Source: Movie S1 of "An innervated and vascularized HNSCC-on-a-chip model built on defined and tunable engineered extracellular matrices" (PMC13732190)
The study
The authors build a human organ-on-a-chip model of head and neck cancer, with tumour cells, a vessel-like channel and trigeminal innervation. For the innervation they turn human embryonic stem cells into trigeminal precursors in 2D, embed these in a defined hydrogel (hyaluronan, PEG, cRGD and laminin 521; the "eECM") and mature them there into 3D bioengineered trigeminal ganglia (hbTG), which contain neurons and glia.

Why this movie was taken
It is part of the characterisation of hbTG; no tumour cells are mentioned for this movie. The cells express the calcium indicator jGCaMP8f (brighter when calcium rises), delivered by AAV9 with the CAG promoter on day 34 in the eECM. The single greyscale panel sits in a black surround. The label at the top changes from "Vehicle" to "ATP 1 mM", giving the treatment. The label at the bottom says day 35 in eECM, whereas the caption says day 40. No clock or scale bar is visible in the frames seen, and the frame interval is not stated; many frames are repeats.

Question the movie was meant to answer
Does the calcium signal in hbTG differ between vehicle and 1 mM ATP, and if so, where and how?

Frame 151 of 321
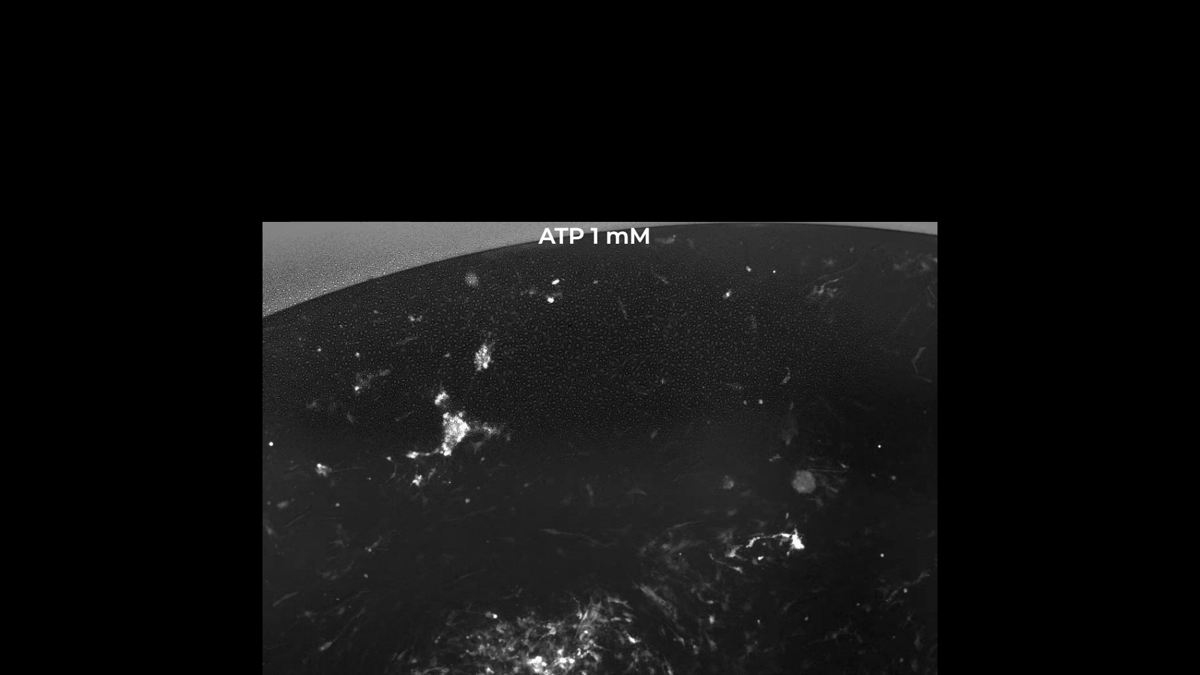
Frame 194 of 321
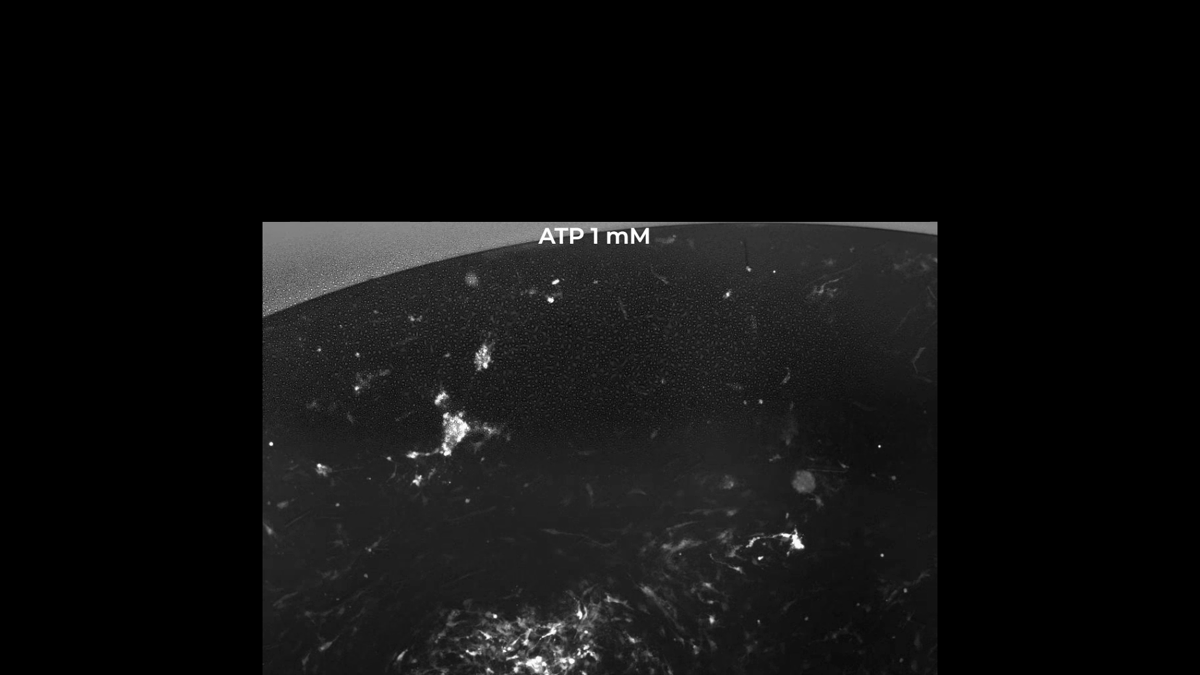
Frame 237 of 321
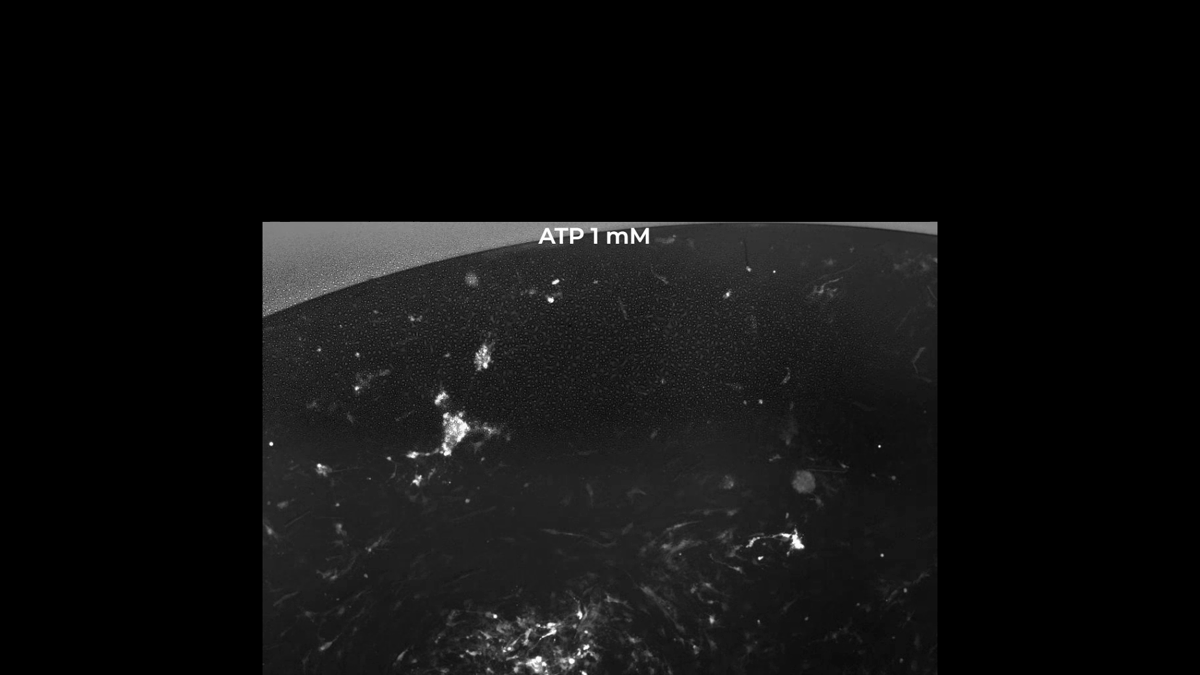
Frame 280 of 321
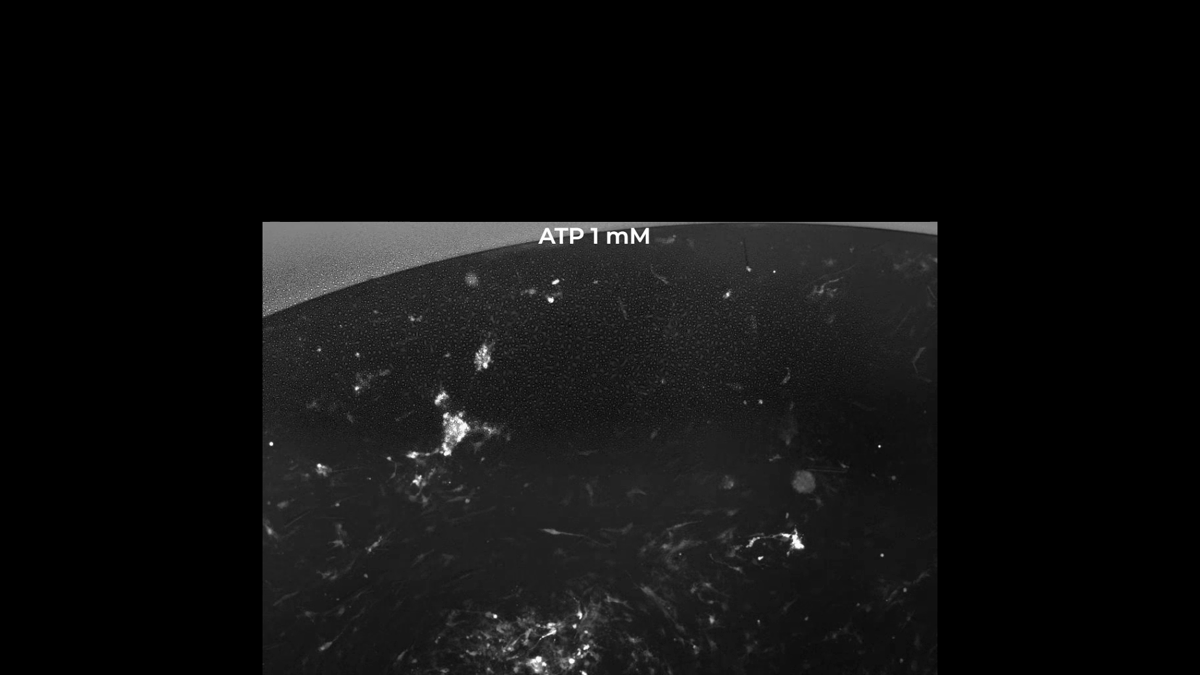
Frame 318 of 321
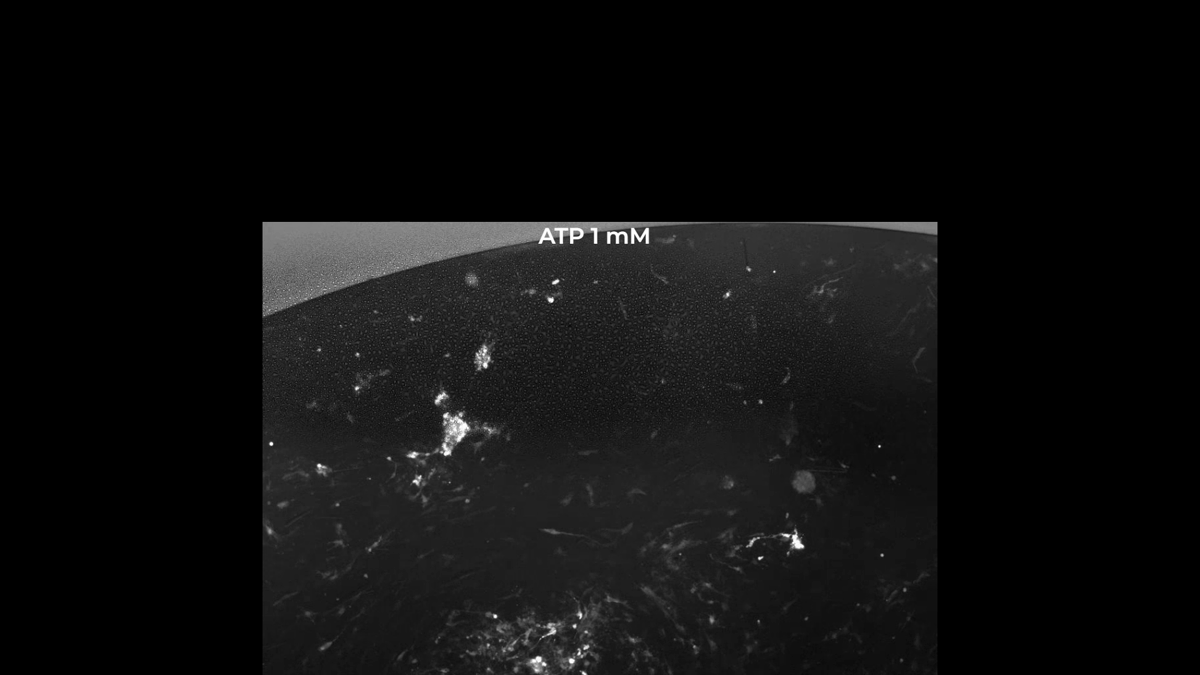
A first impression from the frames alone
A silent beaded cell starts repeated sharp transients that become more frequent, well away from the front. Seen: silent under vehicle, then sharp transients at about 117, 134, 172 and 185, later about every 10 frames, and by about 280 no full return to baseline between peaks. Its process becomes visible as a thin line. Elongated lower cells instead show mostly one slow rise and fall. Inference: this could be a neuron driven into repeated firing, or a cell with frequency-coded store release as ATP slowly increases. Known: many cells oscillate at low agonist and give sustained rises at high agonist. It is the best candidate in this field for a neuronal-type ATP response, but identity and cause are not shown.

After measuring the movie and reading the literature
Silent cell starts repeated calcium pulses after ATP
One small cell with a process is quiet at first and then gives repeated, nearly equal calcium pulses after the ATP label appears, but of the three such pulsing cells found one was already pulsing before ATP and then stopped, so the pulsing alone does not show an ATP-driven neuron.

No marker, blocker, vehicle-only recording or frame interval exists here, so neither neuron nor ATP cause can be tested. The one control, the vehicle period, partly contradicts the reading: of three repeatedly pulsing cells, one pulses before ATP.

What is seen is still real. The cell lies under the upper gel edge, left rather than right of the panel middle, at (532,291); its pulse times identify it. The file repeats each acquired image about 4.3 times, so 'every 10 frames' is two to three images. The cell is flat through vehicle and ten ATP images, apart from a small rise at frame 52. It then pulses at 117, 138, 172, 185, 198, 207, 220, 232, 241 and 250 with near-equal peaks (CV 0.06). Its process, dim but visible beforehand, follows the soma (r=0.98); neighbours do not. The picture does not move during pulsing.

The acceleration is narrower than claimed. Up to frame 250 intervals shorten (p=0.01-0.04, endpoint chosen afterwards). Over the whole ATP period they do not (p about 0.4 to 0.95). Sparse pulses become frequent at about 172 and then stay so. The trough is higher from 250 to 305 but falls to 44 at 314; neither a sustained response nor simple overlap of events is established.

The other two pulsers differ from the target. The cell at (585,453) starts at 95-104 but neither accelerates nor keeps its peak height. The cell at (406,340) pulses every three images from the start under vehicle, then slows (4, 4, 5, 7, 11) and stops by about 202. All three thresholds gave the same three cells, and injected test pulses were recovered 40 of 40.

Two of two silent cells starting after the label, during the wider tissue response, make an ATP link the leading guess, at about even odds. Chance restart of spontaneous activity and disturbance by fluid addition remain: background and image position change around 48-65, before the label does. Slow store oscillation is an inference. P2X3 responses in human stem-cell sensory neurons were self-inactivating, unlike these pulses, but that does not exclude neuronal firing.

The paper reports only a general ATP response, without a trace that I found. Silent and spontaneously oscillating cells side by side, with recruitment, are known in human mesenchymal stem cells. What is left as new is one mixed case in trigeminal tissue, and a single cell that stopped.

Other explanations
Causes (with the ATP explanation at 50%): 
1. Spontaneous intermittent activity that happened to restart (about 30%). For: 1 of 3 pulsers active in vehicle; the target pauses 8 images between pulses 2 and 3. Against: 0 cells seen starting in vehicle, 2 after the label.
2. Fluid addition or mechanical disturbance (about 18%). For: centre background falls 40.0 to 31.6 and right side 32.0 to 19.9 between about 61 and 65 after changes from 52-57, outside gel steady near 122 (sampled list); image shifts only at 48-57; small target rise at 52. Against: first target pulse 60 file frames (about 14 images) after 57.
3. Imaging artefact (about 2%). Against: no drift during pulsing, soma and process agree, neighbours do not.
Cell type, a separate question: neuron about 35%, glia/precursor/other about 65%; neuronal firing behind the pulses about 25%. For neuron: beaded process, stereotyped pulses. Against: no marker, general promoter; P2X3 agonist response in human stem-cell sensory neurons was transient and self-inactivating, unlike delayed repeated pulses.

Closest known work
Nearest: PMC4203723 (opened, passages): human mesenchymal stem cells, some oscillate spontaneously and silent ones can be recruited by prolonged stretch. Same: silent and active cells together, recruitment into calcium oscillations. Differs: cell type, stimulus. Left as new: the same mixture in human bioengineered trigeminal tissue around ATP addition, with one vehicle-active cell stopping (n=1).
PMC13732190 (source, opened): same movie, general response only.
PMC8998302 (opened, passages): human iPSC sensory neurons, transient self-inactivating P2X3 response; no delayed repeated pulses in passages read.
PMC5766621 (opened, passages): hESC sensory neurons fire spontaneously on electrode arrays, maximum near 6 weeks; no ATP.
PMC5601250 (opened, passages): human fetal astrocytes, ATP through P2Y, store release plus entry; peak and sustained phase.
PMC6834637 (opened, passages): urothelial cells, sustained response up to 1 mM ATP.
PMC9330736 (opened, passages): purinergic activation of DRG glia/neurons in vivo; no matching pulses in passages read.
PMC6277884 (abstract only): spontaneous astrocyte transients altered by purinergic antagonists.
Ten searches; absence of a direct match is weak evidence.

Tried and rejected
Against the first reading: position wrong; second peak at 138 not 134; no acceleration over the whole ATP period; vehicle-active pulser; process not newly visible.
Against my own first draft: 'fixed peak height in each cell' fails for (585,453), CV 0.23, which also does not accelerate (rho 0.36, p=0.20); 'late raised baseline is expected from overlap' was not supported by an event-summing model; both withdrawn. An early acceleration test (p=0.007) wrongly counted the frame-52 bump as a pulse and was redone.
Other: empty first crop; line at (746,255) is dark, not calcium; (492,432) and (501,464) give sporadic vehicle blips, not sustained pulses; rhythm autocorrelation at lag 3 is 0.70 for the vehicle cell, 0.40 for the target mid-ATP, 0.19 late, so the target is not a clear rhythm throughout.

